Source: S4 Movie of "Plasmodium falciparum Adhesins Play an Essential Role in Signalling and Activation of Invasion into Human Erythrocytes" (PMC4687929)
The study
The authors ask what the cytoplasmic tails of parasite adhesins, proteins that bind red blood cell receptors, do in invasion. They replace or mutate the tail of one adhesin, PfRh4, and film merozoites, the invasive form of the parasite, released from ruptured schizonts among human erythrocytes.

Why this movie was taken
It shows the control line, Rh4-WT tail (strain W2mef, PfRh4 carrying the normal tail sequence), for comparison with lines carrying altered tails. The erythrocytes were treated with neuraminidase, which blocks use of sialic acid-containing receptors and leaves the route through PfRh4 and its receptor CR1. Single greyscale panel of live cells settled as a monolayer at 37°C; no fluorescent marker is described. The methods give 4 frames per second, but the printed clock (-1.00 s to 89.50 s over about 291 frames) suggests about 0.3 s per frame. What time zero marks and the scale are not stated.

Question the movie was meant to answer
How do merozoites with the normal PfRh4 tail and neuraminidase-treated erythrocytes behave when they come into contact?

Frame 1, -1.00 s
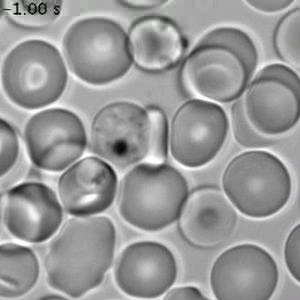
A mature schizont sits among its future hosts, still closed and about to release its merozoites. It nearly fills its red cell: the contents are granular, and the haemozoin, waste crystal from digested haemoglobin, is packed into one dense dark body, as expected late in the cycle. Its rounded outline is intact and no free merozoites are evident, so zero on the clock may mark rupture. Red cells press against it, one standing on edge, so released parasites would meet targets almost at once. A smaller neighbour contains a rounded inclusion with dark granules, probably a younger parasite, though a fold in the membrane could contribute.

In other work, egress takes seconds, after which merozoites attach, deform the red cell, reorient their apex and enter through a tight junction driven by actomyosin. Adhesins released from apical organelles bind receptors, and their cytoplasmic tails may carry signals into the parasite. Here neuraminidase has removed the sialic acid that many ligands need, leaving the PfRh4–CR1 route to carry much of the load. Because this line has the normal PfRh4 tail, it sets the baseline: whether contact leads to deformation and entry, and how the red cell responds afterwards.

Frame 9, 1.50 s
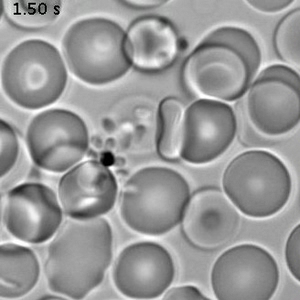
The schizont has ruptured, freeing merozoites within about a second. Its contents first pale and lose contrast around -0.25 to 0.25 s, probably as haemoglobin leaks from the failing red cell membrane. By 0.50 s the first parasites emerge on the side away from the edge-on red cell, and by 1.00 s the haemozoin has followed, probably within its residual body. A thin, pale ghost of the host cell remains, with some merozoites still inside or over it. This supports clock zero as roughly the moment of rupture.

The one-sided exit suggests expulsion through a local opening. In other work, proteases weaken the vacuole and host cytoskeleton, and stored pressure and membrane curling then drive parasites out. Meanwhile the edge-on red cell is pushed against its neighbour, probably by the schizont's shift and release of force.

Several merozoites now lie beside or over nearby red cells, so contact is possible, but no clear parasite-driven deformation is evident yet.

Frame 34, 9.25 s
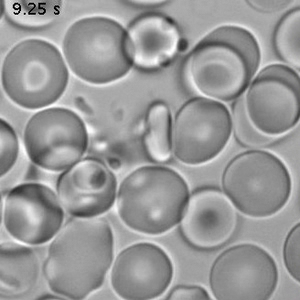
The merozoites are dispersing and beginning to sample nearby red cells, but none has visibly entered. The ghost of the old host fades by about 5 s. The haemozoin slips between two neighbours, then blurs as its residual body leaves focus.

The clearest contact is on the rounded red cell below the rupture site. A merozoite, bright probably because it lies above focus, reaches its margin by about 4 s and travels roughly half its width between 5.25 and 9.25 s; a second lies near the edge. Staying over one cell suggests weak, reversible adhesion. Its movement could be gliding, rolling or drift, and the red cell is not clearly wrapping around it.

The edge-on red cell moves into the vacated space after about 5 s, and its flattened neighbour rounds up, as expected when elastic membranes are unloaded. By 9.25 s the edge-on cell's exposed face is uneven beside probable merozoites, perhaps early deformation, but the cell is also moving and turning. Whether this reflects PfRh4–CR1 binding cannot be seen here.

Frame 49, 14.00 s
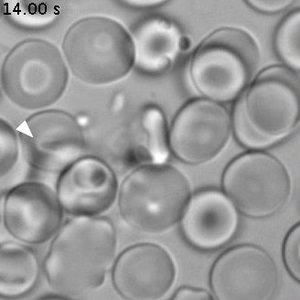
A merozoite is now moving over a red cell beside the rupture site and deforming it, the first clear parasite-driven response, and it is the cell the authors mark with arrowheads. It appears as a small dark spot near the far edge at 11.50-11.75 s, resolves by 12.25 s into an oval body of the same size and shape as the free merozoites, and moves inward until 13.25 s, its leading end crossing roughly 40% of the cell's width in under 2 s. By 14.00 s it can no longer be told apart from a broad dark fold across the cell. Adhesion and the parasite's actomyosin motor would explain both the travel and the fold. A bright concavity was already there, and the whole field was refocused at about 9-10 s, so the fold's contrast is not all new. Entry is not visible.

Another merozoite stays over the rounded red cell without obvious wrapping, so contact alone is not enough. The edge-on cell's protrusion is drawn out by 10.25 s beside a merozoite and largely smooths out by 14.00 s, favouring transient distortion over invasion. At its foot, the dense dark haemozoin comes back into focus at 13.50-14.00 s, against the margin of the rounded cell.

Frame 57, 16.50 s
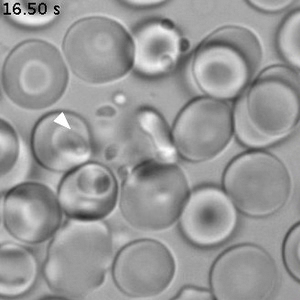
The arrowed red cell is still being deformed, and the distortion now travels across it. A small round dark body shows at the fold's end near the rupture site at 15.25 s, and the fold then shortens and shifts to that side, becoming a compact hollow by 16.50 s with small rounded features at its edge. A merozoite moving over the membrane and pulling it locally would fit, but the whole cell also shifts and its outline sharpens, so tilting or settling may contribute. No parasite is clearly inside.

A dark band appears on the rounded red cell where it meets the edge-on cell, from about 14.75 s and broad by 16.50 s. It continues directly from the haemozoin that reached this margin at 14.00 s, so it is probably the residual body sliding out of focus over or under the cell, with pressure from the turning edge-on cell flattening the margin. A merozoite lies beside it, but a host response to that parasite is not shown. The merozoite over the cell's centre dims and barely moves.

Other merozoites settle into focus as small oval bodies. One lies against the already infected cell around 15.25-15.50 s, then separates without deforming it, showing that contact can be brief and unproductive.

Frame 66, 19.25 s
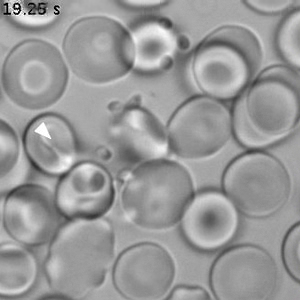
The arrowed red cell remains strongly deformed, and its distortion tightens from a compact hollow into a narrow oblique crease by about 18.25 s, which persists to 19.25 s. The cell also becomes narrower and more oval as it shifts away from the rupture site. A merozoite pulling membrane around itself, probably with its actomyosin motor, could produce this fold, with the small bright feature at the crease's end a possible attachment site. Tilting of the whole cell remains an alternative, and entry is still not evident.

The rounded red cell's dark band fades as the edge-on cell turns and broadens, leaving a round outline, and a dark patch then lies just outside it under the edge-on cell, as expected if the haemozoin has slid back off the margin. A merozoite remains at the rounded cell's margin beside the infected cell, and another probable one reaches its far margin by 19.00 s, without obvious wrapping.

Two other merozoites gather at the edge-on cell's free end between about 18.25 and 19.25 s, making new contacts. Another between the cells changes from an oval to a round profile, consistent with tumbling rather than stable attachment.

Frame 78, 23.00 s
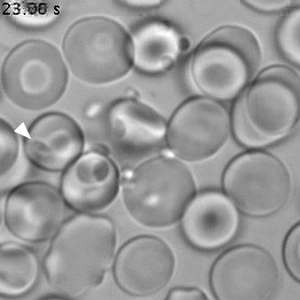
The arrowed red cell is still actively distorted, but the distortion changes form, which fits a merozoite working on the membrane better than simple tilting. Its oblique crease bends into a curved fold by about 20-21 s. A small, dark-rimmed oval body then resolves near the far side by 22.25 s and lies close to the margin at 23.00 s, beside a second hollow. This is probably the merozoite, now carried or moving away from the rupture site. Meanwhile the host cell rounds up, so tension is partly relaxing. The oval could still be a membrane pocket, and I cannot tell whether it is on the surface or inside.

The bright merozoite at the rounded cell's far margin travels onto its face by 21.75 s without wrapping it, consistent with gliding or loose rolling. Another turns elongated and settles against the infected cell by about 22.25 s, with no obvious deformation. As the edge-on cell tilts, a small rounded indentation or overlying parasite appears at its free end; one merozoite stays nearby, detached.

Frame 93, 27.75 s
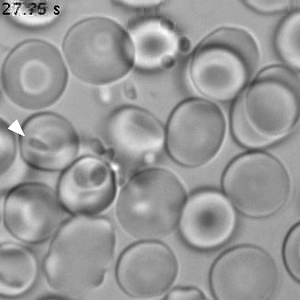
The arrowed red cell is relaxing around a persistent elongated feature, as if the strongest pulling is over. Its curved fold and second hollow flatten by about 25 s, leaving a narrow, dark-rimmed oval near the far side that lasts to 27.75 s. This fits a merozoite holding its attachment before entry, as seen between deformation and penetration in other work. It could equally be a remaining membrane pocket; internalisation is not evident.

The rounded feature on the edge-on cell was an overlying merozoite, not an indentation: it separates by 24.0 s, crosses toward the infected cell and joins another at its margin by 27 s. The edge-on cell keeps no obvious wound or fold from it, so this contact was reversible. Merozoites now cluster beside the infected cell without deforming it.

The rounded cell gains a dark patch on the margin facing the edge-on cell by 27.75 s. A dark streak lay just outside that margin at 27.25 s, beside a bright merozoite, so the haemozoin drifting back over or under the cell is a likely source. A local dent made by the nearby merozoites or by the turning edge-on cell is possible, but the outline stays round.

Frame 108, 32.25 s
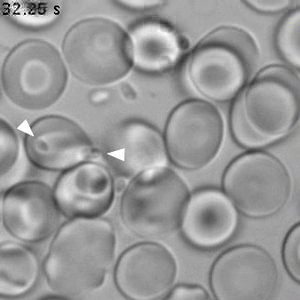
The arrowed red cell is now engaged by a second merozoite, which draws its membrane out abruptly. Two merozoites beside the already infected cell shift together toward the arrowed cell and overlap in the gap between the two hosts by about 30.25 s. The host margin stays round until 31.50 s, then is pulled to a point ending at a parasite by 32.25 s, where a second arrowhead appears. Such a fast, local change fits strong adhesion and motor-driven pulling better than drift or tilting. PfRh4-CR1 binding could contribute, but is not visible.

The first merozoite, if that is the dark-rimmed oval, shortens from about 30 s into a compact, nearly round body. It may be turning end-on, as in the apical reorientation known from other work, or starting to enter; a shrinking membrane pocket remains possible.

A dark, blurred patch moves inward from the rounded red cell's margin between about 28.50 and 31.50 s while the outline stays round. Merozoites touch the margin, so local folding is possible, but the patch is as well explained by haemozoin drifting out of focus across the cell. Deformation there is therefore not established.

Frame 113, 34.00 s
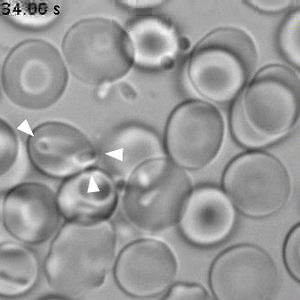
The second merozoite keeps a strong hold on the arrowed red cell, and the membrane appears to be wrapping around it. The drawn-out point shortens by 33.00 s, leaving a dark-ended body in a bright hollow just inside the host outline. This fits membrane being pulled around the parasite by adhesion and its motor, although it could still lie above or below the cell; entry is not established. The first compact body stays in place, consistent with stable attachment.

By 33.50 s a small dark spot, newly arrowed, sits where this host meets the infected cell. It is probably a third merozoite, perhaps the other of the pair that reached this gap at 30 s, but the pressed membranes could also produce it.

The rounded cell's dark patch fades, while two elongated bright features, either merozoites over its face or residual folds, become distinct. It also slides over the edge-on cell, so mechanical effects remain possible. Farther away, a bright free merozoite reaches a flattened red cell's margin by 33.25 s and swings while staying in contact, suggesting tethering by one end.

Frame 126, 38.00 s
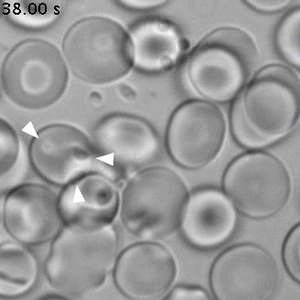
The second merozoite is still deforming the arrowed red cell, and the membrane response around it is spreading. Its dark-ended profile shifts between compact and oval forms, then by 38.00 s lies within a dark fold above a bright hollow that has widened toward the infected cell. Continued adhesion and motor-driven pulling would fit, though the host also rounds up and turns against its neighbour. The first compact body has shrunk to a small pale ring in the same place while distant cells keep the same focus, which favours a parasite sinking in end-on over a focus change; entry is still not proven. The third arrowhead moves along the contact with the infected cell at 35.50 s, as the dark spot there is lost, and no distinct third parasite resolves yet.

The rounded red cell may be responding to a merozoite of its own. A bright body travels toward its far margin by 35.25 s, and short dark furrows flank it from about 37 s. Their sharp edges suggest folded membrane, and the edge-on cell has moved off the opposite side, but the cell outline stays round and out-of-focus haemozoin could add to the dark signal.

The merozoite tethered to the distant flattened cell lets go by about 35 s, leaving no visible deformation.

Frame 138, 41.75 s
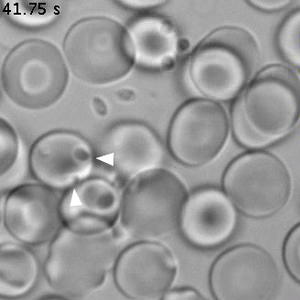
The second merozoite seems to be moving from violent pulling to a settled position in the arrowed red cell. Its dark profile sharpens from about 39.25 s into an oval body just inside the margin, with a pale rim, and stays there. Meanwhile the fold and wide bright hollow around it shrink and the host rounds up. This fits a parasite seated in a membrane pocket or beginning entry, roughly ten seconds after it first drew the membrane out; in other work on this strain, contact and deformation last 9-13 s before entry begins (PMC4344246). A parasite stably attached above or below the cell would look similar.

The first body closes from a pale ring to a bright dot by about 40 s and then to a faint mark, as its arrowhead is dropped. It took about 10 s to shrink from the compact body, which matches the 10-11 s reported for internalisation (PMC4344246), so it has probably entered, though turning of the host could also hide it. A small notch persists at the contact with the infected cell, perhaps a third merozoite.

The rounded red cell loses its furrows by about 39.25 s, and two bright bodies, probably merozoites, pass beyond its margin into the gap beside the infected cell. Any deformation there was brief and reversible.

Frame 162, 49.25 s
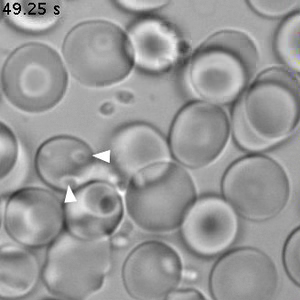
The arrowed red cell now holds marks of three merozoites, and it begins to contract while they settle. The second merozoite's dark profile softens from about 44.25 s into a pale-ringed body by 46.75-48.00 s, then a faint one within the outline by 49.25 s. The nearby fold is gone, as expected if the parasite no longer pulls on the membrane and is sinking into a vacuole. Most of this fading precedes a stage jolt at 49.25 s, so entry is likely but unproven. The notch near the infected cell resolves by about 43 s into an oval body under a bright ridge inside the margin, making a third merozoite more likely than pressed membranes. The first remains as a faint spot on the far side. The host's projected area falls by more than a tenth from 42 s, in both length and width, while a distant red cell keeps its size.

The rounded red cell has flattened into a smooth-edged disc. A blurred dark spot crosses it at about 44.50-47.25 s, probably haemozoin drifting above or below. Bright merozoites tumble in the gap beside it. Two others move over the face and margin of the next red cell without visibly indenting it, so contact alone still often fails to provoke a response.

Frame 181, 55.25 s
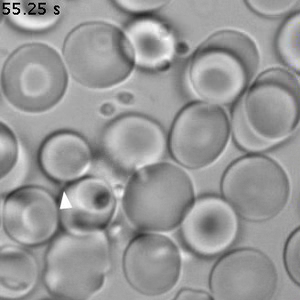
The arrowed red cell keeps contracting into a smaller, rounder cell with a thicker, darker edge. The shrinkage continues steadily from the previous interval and levels off by about 54 s, with projected area down by roughly a quarter since 42 s. Tilting of a disc would narrow one axis, whereas here both shorten, so the cell is probably becoming more spherical. In other work, red cells crenate (echinocytosis) about 31-38 s after a parasite finishes entering, in 92% of invasions by this strain (PMC4344246). This could be an early stage, but no spikes are visible and volume is not measured.

The second merozoite's pale ring shrinks to a faint marginal mark by 52 s and is lost by 55.25 s, when its arrowhead is gone. That fits entry, although a dark blur now lies just outside the margin, so an external parasite out of focus remains possible. The third body also loses definition after about 51 s at the contact with the infected cell.

The ruptured schizont's haemozoin returns to sharp focus at about 51.50 s, wedged between the flattened disc and the next red cell without indenting either. In the gap beside the disc, a merozoite changes from elongated to compact, suggesting it tips end-on. Another stays on the next red cell's face, still without wrapping.

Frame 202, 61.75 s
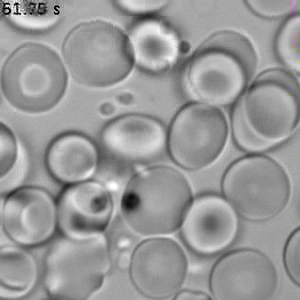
The arrowed red cell holds its contracted, rounded shape without progressing: it shifts toward the tilting neighbour, keeps about the same diameter and a thick smooth edge, and shows no spikes or renewed pulling. This is compatible with a host after invasion but does not prove it. The last arrowhead is gone by 61.75 s, with no third parasite distinct. The dark blur outside this cell broadens into shading beside the tilting neighbour, so it was probably not an external merozoite.

The schizont's haemozoin leaves the junction below the flattened disc and moves over the disc by 56.50 s. It sharpens, crosses the near face and reaches the margin by 60.75 s without indenting the cell, which suggests passive drift above or below it.

Merozoites still produce no response elsewhere. The one over the next red cell is lost from its face by 56.50 s, leaving it smooth, and those in the gap tumble and drift.

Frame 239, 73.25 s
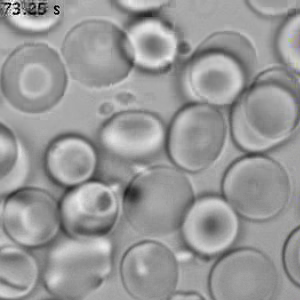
The arrowed red cell stays contracted and rounded, with no renewed pulling and no spikes, so its response has stalled rather than advanced to clear echinocytosis. Its rim is still thick, and a faint dark spot shows inside its lower half from about 71.5 s. This could be a newly internalised parasite, but uneven membrane or a focus change would look the same, so invasion remains unproven.

The merozoites left in the gap beside the flattened disc are still mobile and not committed to a host. One lies against the disc's margin at 67.75 s without indenting it. By 71.5 s, bright bodies reach the edge and face of the next red cell, and one remains over it at 73.25 s. That cell slides into the emptied gap but stays smooth, so there is contact, probably weak, without wrapping. Another merozoite switches between round and elongated profiles beside the same cell, as expected from tumbling.

The haemozoin wanders back and forth over the disc, supporting passive drift.

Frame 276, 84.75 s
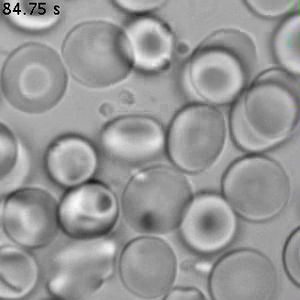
The merozoites still outside host cells continue to touch red cells without provoking a lasting response. One stays at the flattened disc's upper margin, shifting just outside the outline at 79.00 s and back over the face by 83.00 s, yet the membrane neither dents nor wraps. That suggests weak attachment or Brownian movement above the cell. The body over the next red cell fades from about 77 s and is gone by 84.75 s, leaving a smooth face. Without any preceding deformation, loss of focus or detachment is likelier than entry. Beside that cell, a second, fainter body becomes distinct near the bright one by 83.00 s, and both lie in the gap by 84.75 s.

The arrowed red cell remains small and round, with a faint dark area still in its lower half. A second, smaller dark mark becomes visible from about 76 s on the side toward the tilting neighbour and stays there. Two stable marks fit parasites inside the cell, but neither has a resolved ring form. Its rim is slightly uneven but has no clear spikes, so echinocytosis is not established.

The haemozoin blurs at 79.00 s, sharpens by 83.00 s and doubles back over the disc, as expected for passive drift in depth as well as sideways.

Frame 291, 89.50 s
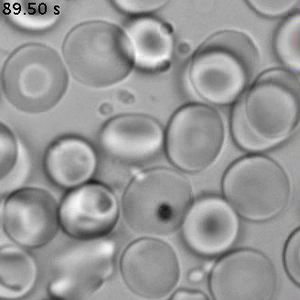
The recording ends with the arrowed red cell still small, round and smooth-edged, about 57 s after the second merozoite pulled its membrane to a point. The small dark mark between its centre and the side facing the tilting neighbour keeps its place and sharpens, and the fainter lower shading also remains. Marks this steady are more like internal parasites than shifting membrane contrast, but no ring form resolves. Strong deformation, recovery and lasting contraction are well supported; entry is likely, and echinocytosis did not appear by the end.

The leftover merozoites still fail to provoke a host response. At the flattened disc's upper margin, the bright body is now a clearer pair, one part outside the outline and one over the face, probably two parasites or one elongated one; the membrane stays undented. In the nearby gap, two bodies look joined around 87.00 s, then swing relative to each other, one ending against the large flattened cell without indenting it. They may be stuck together and tumbling.

The haemozoin drifts inward over the disc and sharpens until its clumped texture resolves, consistent with passive movement into focus.

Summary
A mature *P. falciparum* schizont ruptured at about clock zero, expelling merozoites to one side within roughly a second and leaving haemozoin behind. Freed parasites dispersed among neuraminidase-treated red cells. From 11.5 s a merozoite moved over one host beside the rupture site, which folded and creased in a travelling pattern. That response had relaxed by about 25-28 s around a small body, which rounded up from 30 s and closed to a dot by about 40 s. At 31.5-32.25 s a second merozoite drew the same host's margin to a point, and membrane appeared to wrap it by 34 s. It settled by about 42 s and was lost by 55.25 s; a third body showed at the contact with the infected cell from about 43 s. From 42 to 54 s the host lost about a quarter of its projected area, becoming round and thick-rimmed until the end. Dark marks on a neighbouring cell were at least partly haemozoin drifting past; any folding there, around 37-39 s, was brief. Other contacts provoked little or no lasting response. In other work, adhesins and actomyosin drive deformation, apical reorientation and junction-mediated entry; none of these molecules is visible here.

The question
Merozoites with the normal PfRh4 tail contact neuraminidase-treated erythrocytes, and some deform one of them strongly; many other contacts are brief and leave no mark. The movie answers partly. Deformation is best shown at 12-25 s and 32-38 s. Entry is likely for the first merozoite (30-40 s) and the second (42-55 s) and possible for the third. The sequence fits published timing, 9-13 s before entry and 10-11 s for entry, and strong deformation goes with successful entry in other work (PMC4344246). No ring form or spikes resolve by the end. The authors describe merozoites with altered tails as often deforming cells weakly and rarely penetrating. One rupture per line cannot show that the tail, or PfRh4-CR1, caused the difference.

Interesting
1. Merozoites touched the already infected cell at 27-30 s without deforming it; one then pulled hard on its neighbour. Infected cells may be stiffer or less receptive. Low confidence: one case, and the arrowed cell may simply be a better host. Test by scoring contacts on infected and uninfected cells, with membrane tension and CR1 measured.

2. The arrowed host took up to three successive parasites, while other cells stayed smooth. High CR1 or membrane softened by the first attack could favour this, as could proximity. Low to moderate confidence. Test by staining CR1 after filming and comparing repeat attacks with those expected from position.

3. The host contracted from about 42 s, while parasites were still settling, and stayed round without spikes to 89.5 s. Both axes shortened and a distant cell kept its size, so simple tilt is unlikely. Published echinocytosis starts 31-38 s after entry ends (PMC4344246), so this is early and may be volume loss, membrane taken up by several vacuoles, or a spherical stage before crenation. The rounding is well supported; the cause is not known. Test with longer three-dimensional imaging, calcium and volume dyes, labelled merozoites, and cytochalasin D to separate attachment from entry.

